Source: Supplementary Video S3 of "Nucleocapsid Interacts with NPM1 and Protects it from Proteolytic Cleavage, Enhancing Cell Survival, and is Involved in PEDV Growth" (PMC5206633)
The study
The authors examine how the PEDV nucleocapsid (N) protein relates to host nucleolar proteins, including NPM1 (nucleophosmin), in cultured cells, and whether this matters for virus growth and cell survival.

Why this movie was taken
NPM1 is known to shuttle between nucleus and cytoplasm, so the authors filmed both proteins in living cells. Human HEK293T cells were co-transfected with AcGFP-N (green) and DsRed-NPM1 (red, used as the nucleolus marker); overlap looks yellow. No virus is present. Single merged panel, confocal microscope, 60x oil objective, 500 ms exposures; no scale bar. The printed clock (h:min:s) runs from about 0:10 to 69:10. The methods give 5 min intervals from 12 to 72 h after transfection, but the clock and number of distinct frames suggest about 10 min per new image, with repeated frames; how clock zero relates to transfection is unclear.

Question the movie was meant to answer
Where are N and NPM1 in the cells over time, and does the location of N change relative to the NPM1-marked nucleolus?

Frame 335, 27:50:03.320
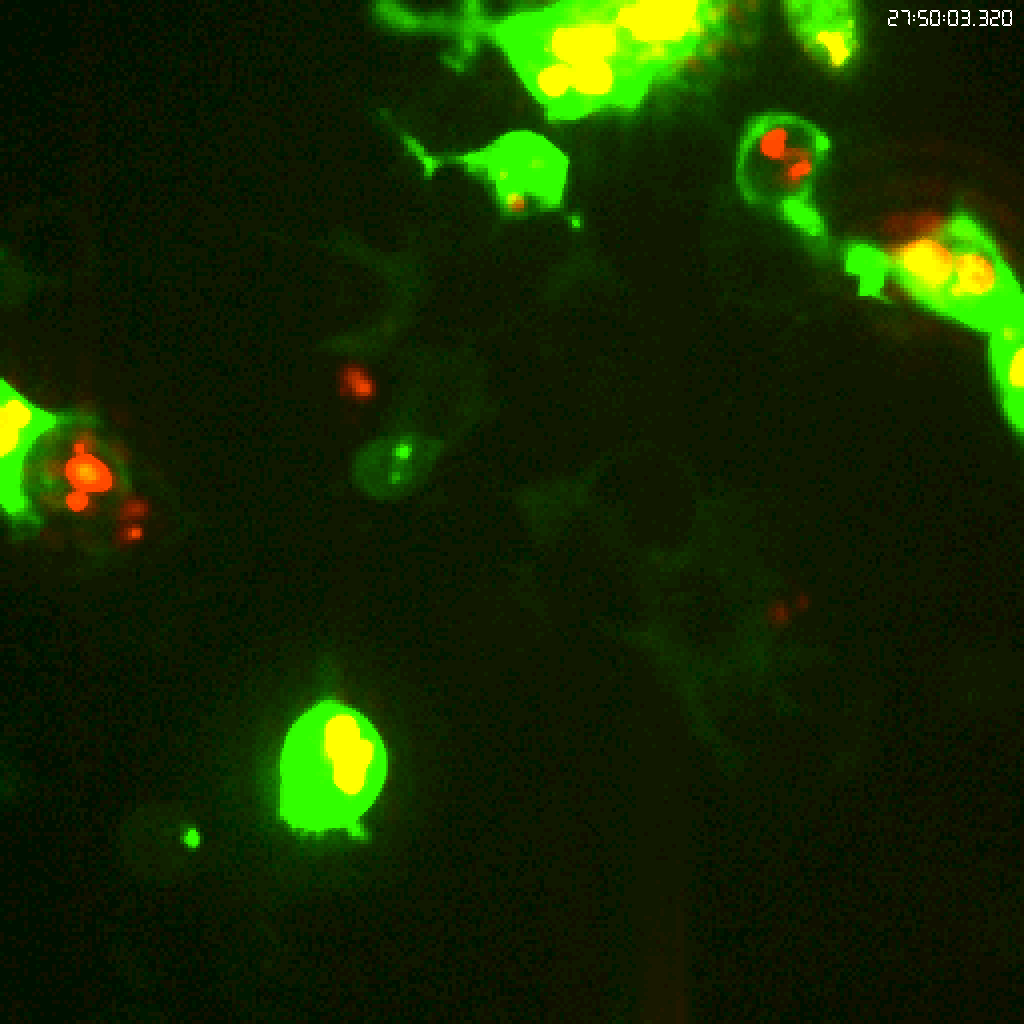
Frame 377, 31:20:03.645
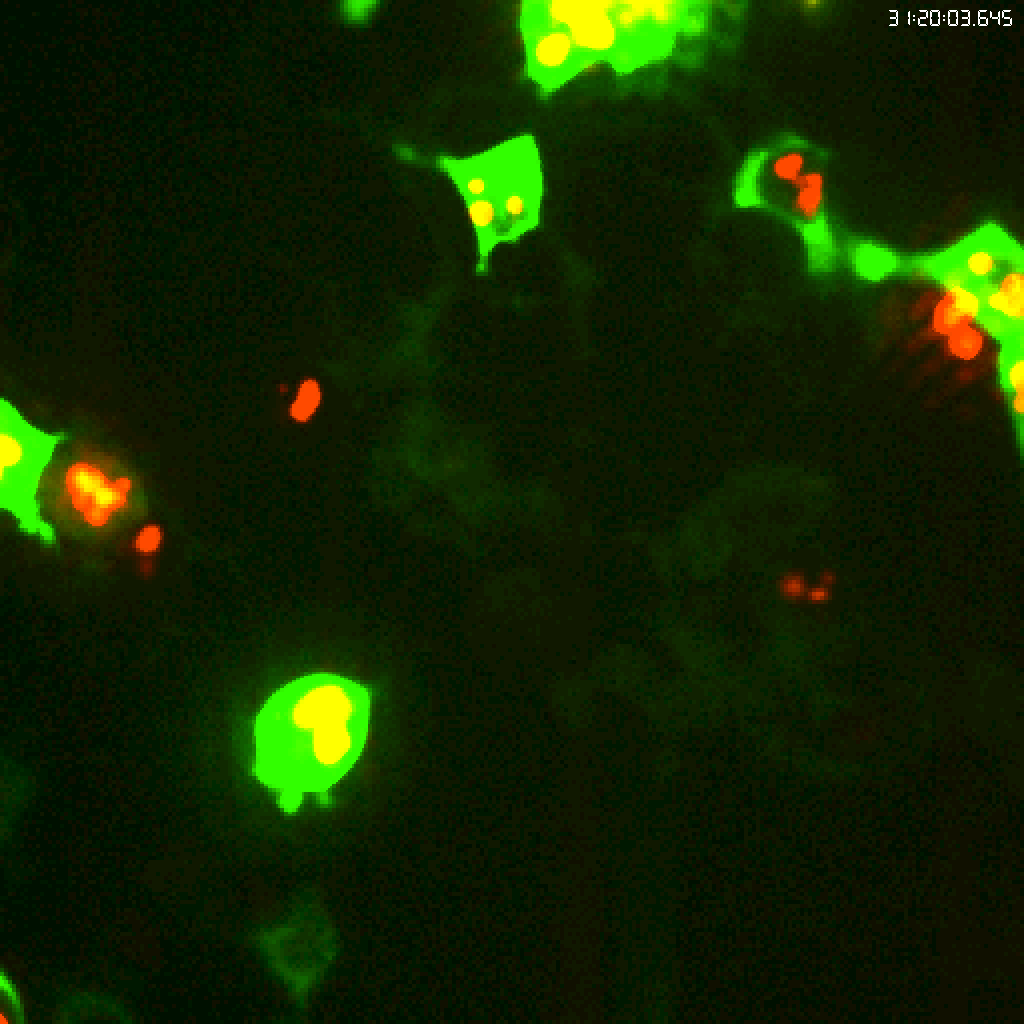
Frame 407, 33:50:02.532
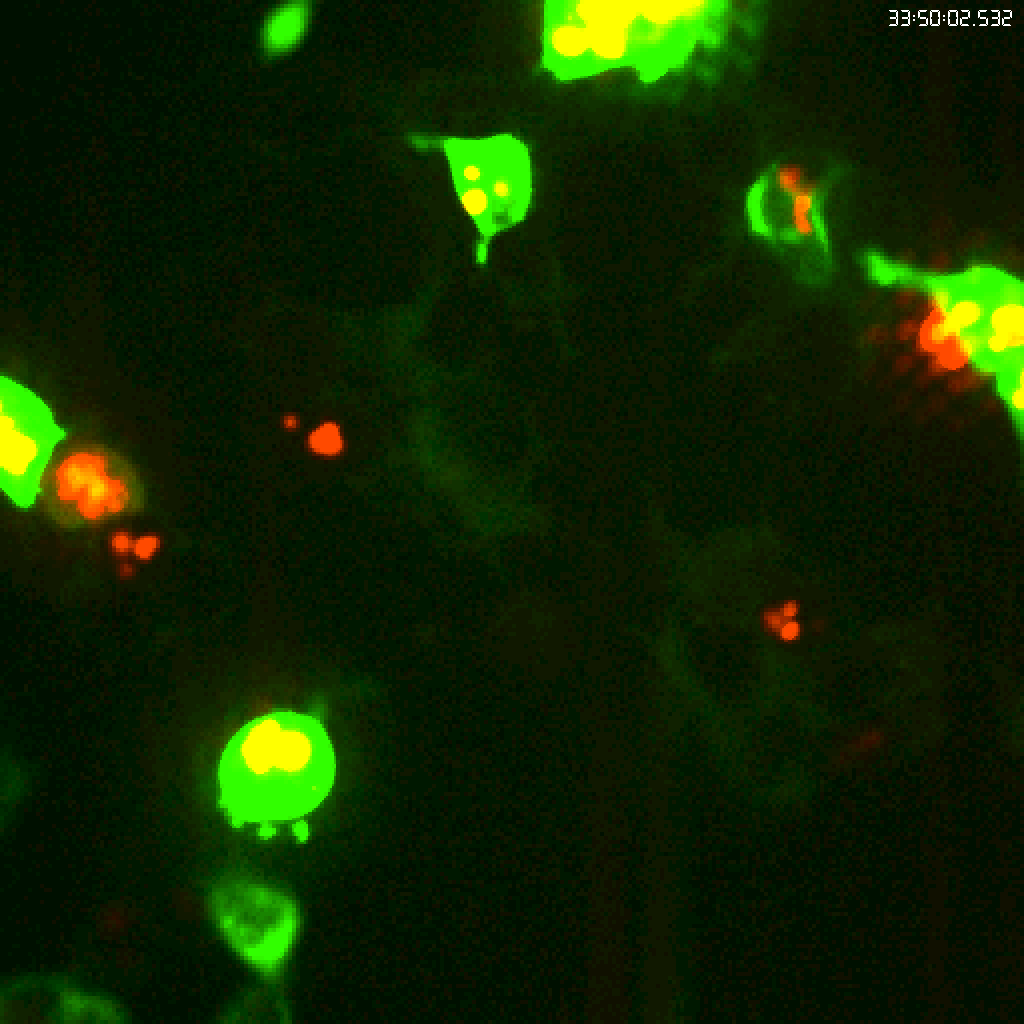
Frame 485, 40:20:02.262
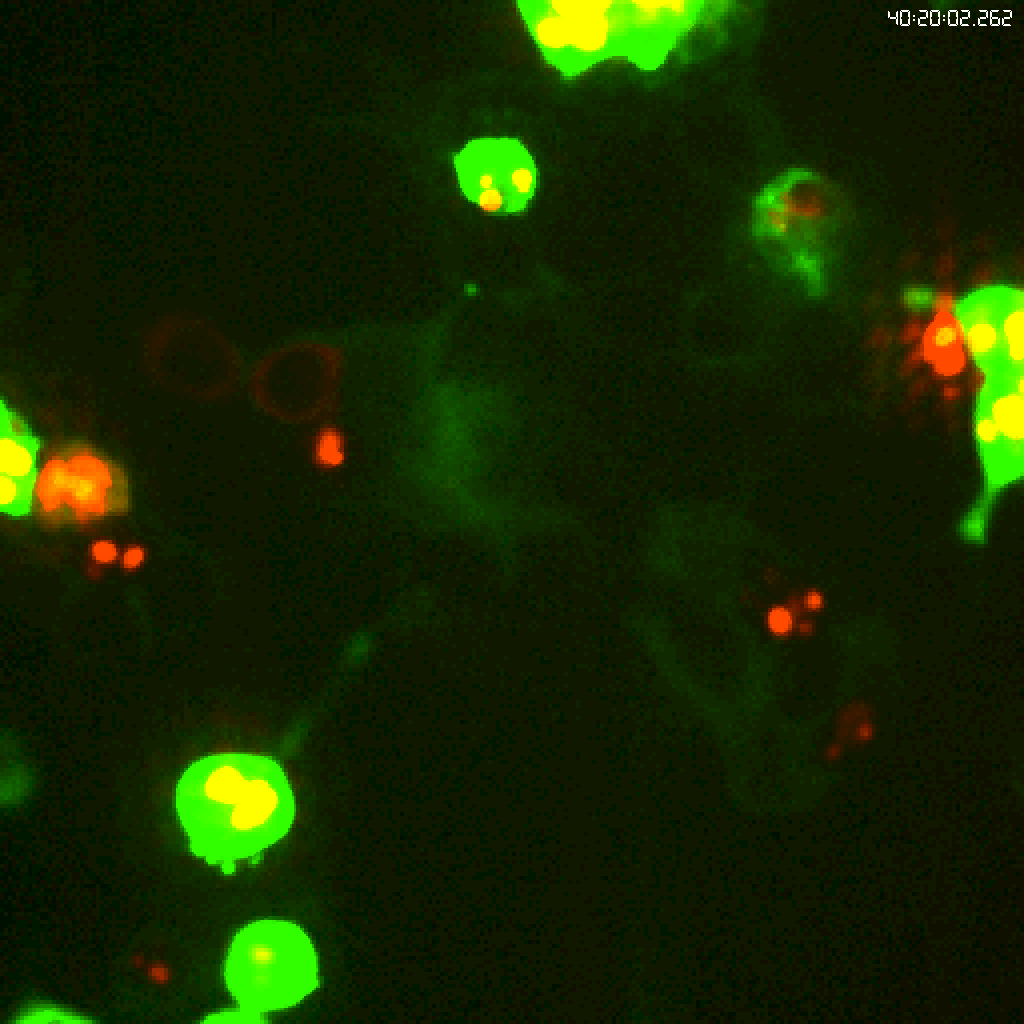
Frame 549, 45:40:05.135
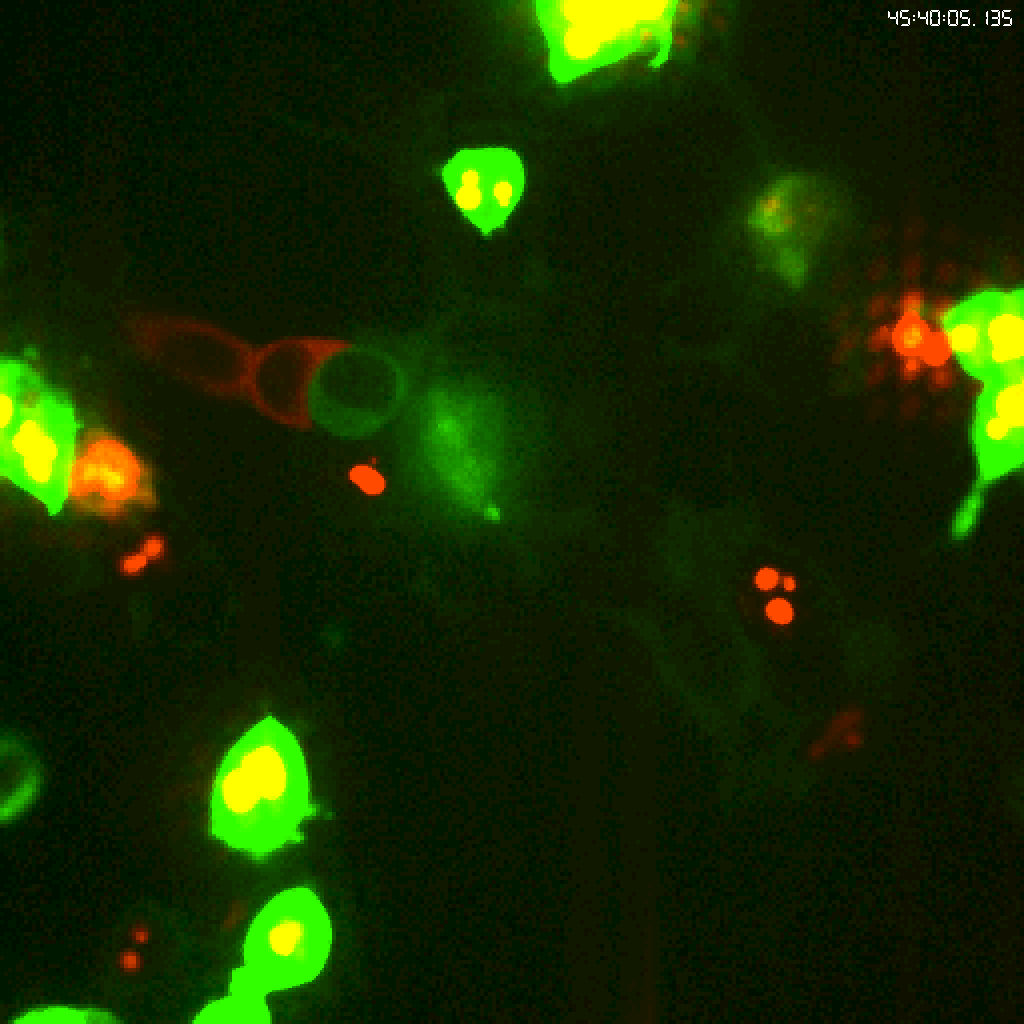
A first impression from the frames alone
N abruptly enters one nucleus and concentrates in an inner core of the NPM1 body, hours after NPM1 was already abundant. Seen: until about 27:20 this cell has a faint N ring around an N-poor nucleus with very bright NPM1 bodies. Within about an hour N fills the nucleus, then a saturated core appears inside the main NPM1 body. It stays there for more than 30 h until the cell fails. The core covers only part of the NPM1 body, and no saturated N cytoplasm lies over it. Inference: NPM1 presence alone does not recruit N; a switch in import or in the nuclear barrier does. Once inside, N may prefer an inner nucleolar layer over the NPM1-rich granular region. It is one cell, with NPM1 saturated.

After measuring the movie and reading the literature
Viral protein enters one nucleus within an hour
In one filmed cell a coronavirus protein that had stayed outside the nucleus spread into it and built up in the nucleolus within about an hour, an event the authors already mark in their figure, while its apparent "inner core" cannot be judged from these overexposed images.

The tests that would settle cause and core position (z-stack, separate channels, single-colour controls, barrier reporter, signal mutants) cannot be run on this movie. What follows is one cell of seven.

The left-edge cell carries very bright nucleolar NPM1 and, from about 21.8 to 27.6 h, a thin ring of N around a dark nucleus. Then the nucleoplasm brightens from about 41 to 66-74 grey levels and the green peak inside the NPM1 body climbs from 124 to clipping in about an hour, accumulating for about three. Background is steady across it and there is no frame jump. Red ghosts stay roughly flat, so colour spill cannot explain the rise. The cell does shift as entry starts, but the nucleus had been dark through earlier movement and stayed filled.

Corrections to the first reader: the core is clipped only until about 31.5 h, though visible for about 33 h. The merge takes the maximum colour, so weak N inside NPM1 bodies is hidden. The early peak of 90-124 resembles bodies without visible N (74-107), so it is not counted as N.

The other cells narrow the claim. NPM1 is visible before nuclear N in 5 of 7 cells, but only the reported one is fast; the others are gradual and saturated. One keeps a dark nucleus beside clipped NPM1 until it deteriorates. One goes the other way: N fills it while NPM1 is weak. So NPM1 abundance alone did not bring visible N in the two clearest cells, but no general order or switch follows.

The inner core is undecided. Red is clipped across the body, so green with the same shape would look smaller, and a right-edge body shows a similar ratio (0.18-0.20). Against that reading, simulation needs roughly 10-30 fold red overexposure, which I could not measure, and that right-edge body is not proven free of N. A true inner layer stays at about 0.3.

As cause, N in the plane increased overall, so rising supply with ordinary import fits as well as a switch or a leaking nucleus. Known import and export signals fit too.

Figure 5A arrows this same cell and the text says NPM1 first, N later. Panels labelled in minutes appear by eye to be hours, so the published 30-minute process looks like about 30 hours, ending as the NPM1 body shrinks. New here is only the one-hour timing and nucleoplasm fill in one cell.

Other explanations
1. Bleed-through: may explain the early 90-124 peak and some late core (red halo rises 57 to 123); not the jump or nucleoplasm fill. The right-edge control is itself not proven N-free: its green peak varies 74-153 early and 100-177 at f617-665, with a ring of 33 over 24. Fig. 2E shows DsRed-NPM1 alone with an empty GFP panel, other cells and settings. As sole cause 0.05.
2. Focus or movement: the cell does move at f331-335, exactly as entry begins, which counts for it; the lasting fill counts against. 0.07.
3. Leaky nucleus in a failing cell: later NPM1 haze and eventual failure fit; the haze rises over about 30 h rather than at entry, and the top-right cell keeps a dark nucleus up to f401. 0.3 as cause.
4. Light from the saturated neighbour: would not give a central core that moves with the body. 0.03.
5. True inner nucleolar layer: favoured by the irregular two-lobed core, a green-poor lobe and the strong overexposure (10-30 fold) needed to imitate it. Against: red clipped throughout, similar ratio in a right-edge body, and 0 of 6 other cells show a measurable core (saturated, so mostly uninformative). 0.3.

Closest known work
Nearest: PMC5206633 (opened), the source: same cell and order; differs in time units and omits the nuclear fill and core. PMC3970149 (opened): AcGFP-PEDV N with B23.1-DsRed, cytoplasm alone or cytoplasm plus nucleolus (up to 60% at 24 h), nucleolar signal 71-90, a functional export signal, fusion about 82 kDa; no entry event filmed in the passages read. PMC13288618 (opened): IBV N with fibrillarin, static. PMC4451415 (opened): review of N proteins in nucleus and nucleolus. PMC12197414 (opened): Hendra M moving between inner FC-DFC and outer layer, with markers. PMC8545122 (opened): HBV core filling and leaving compartments by time and concentration. PMC4786410 (not opened, abstract only): NPM1 binds arginine-rich nucleolar signals. Left as new: only the roughly 1 h timing and nucleoplasm fill in one cell.

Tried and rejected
Additive unmixing was wrong: isolated red bodies came out darker than background. The merge is a maximum and body measurements were redone. Part of one script failed. Inferring the true red profile from pinhole ghosts failed because ghosts overlap; ghost readings of 128-255 are contaminated. Right-edge values at f523-591 pick up the saturated neighbour and were dropped. Automatic masks in a check sometimes merge with neighbours, so cell scoring there rests on the pictures.

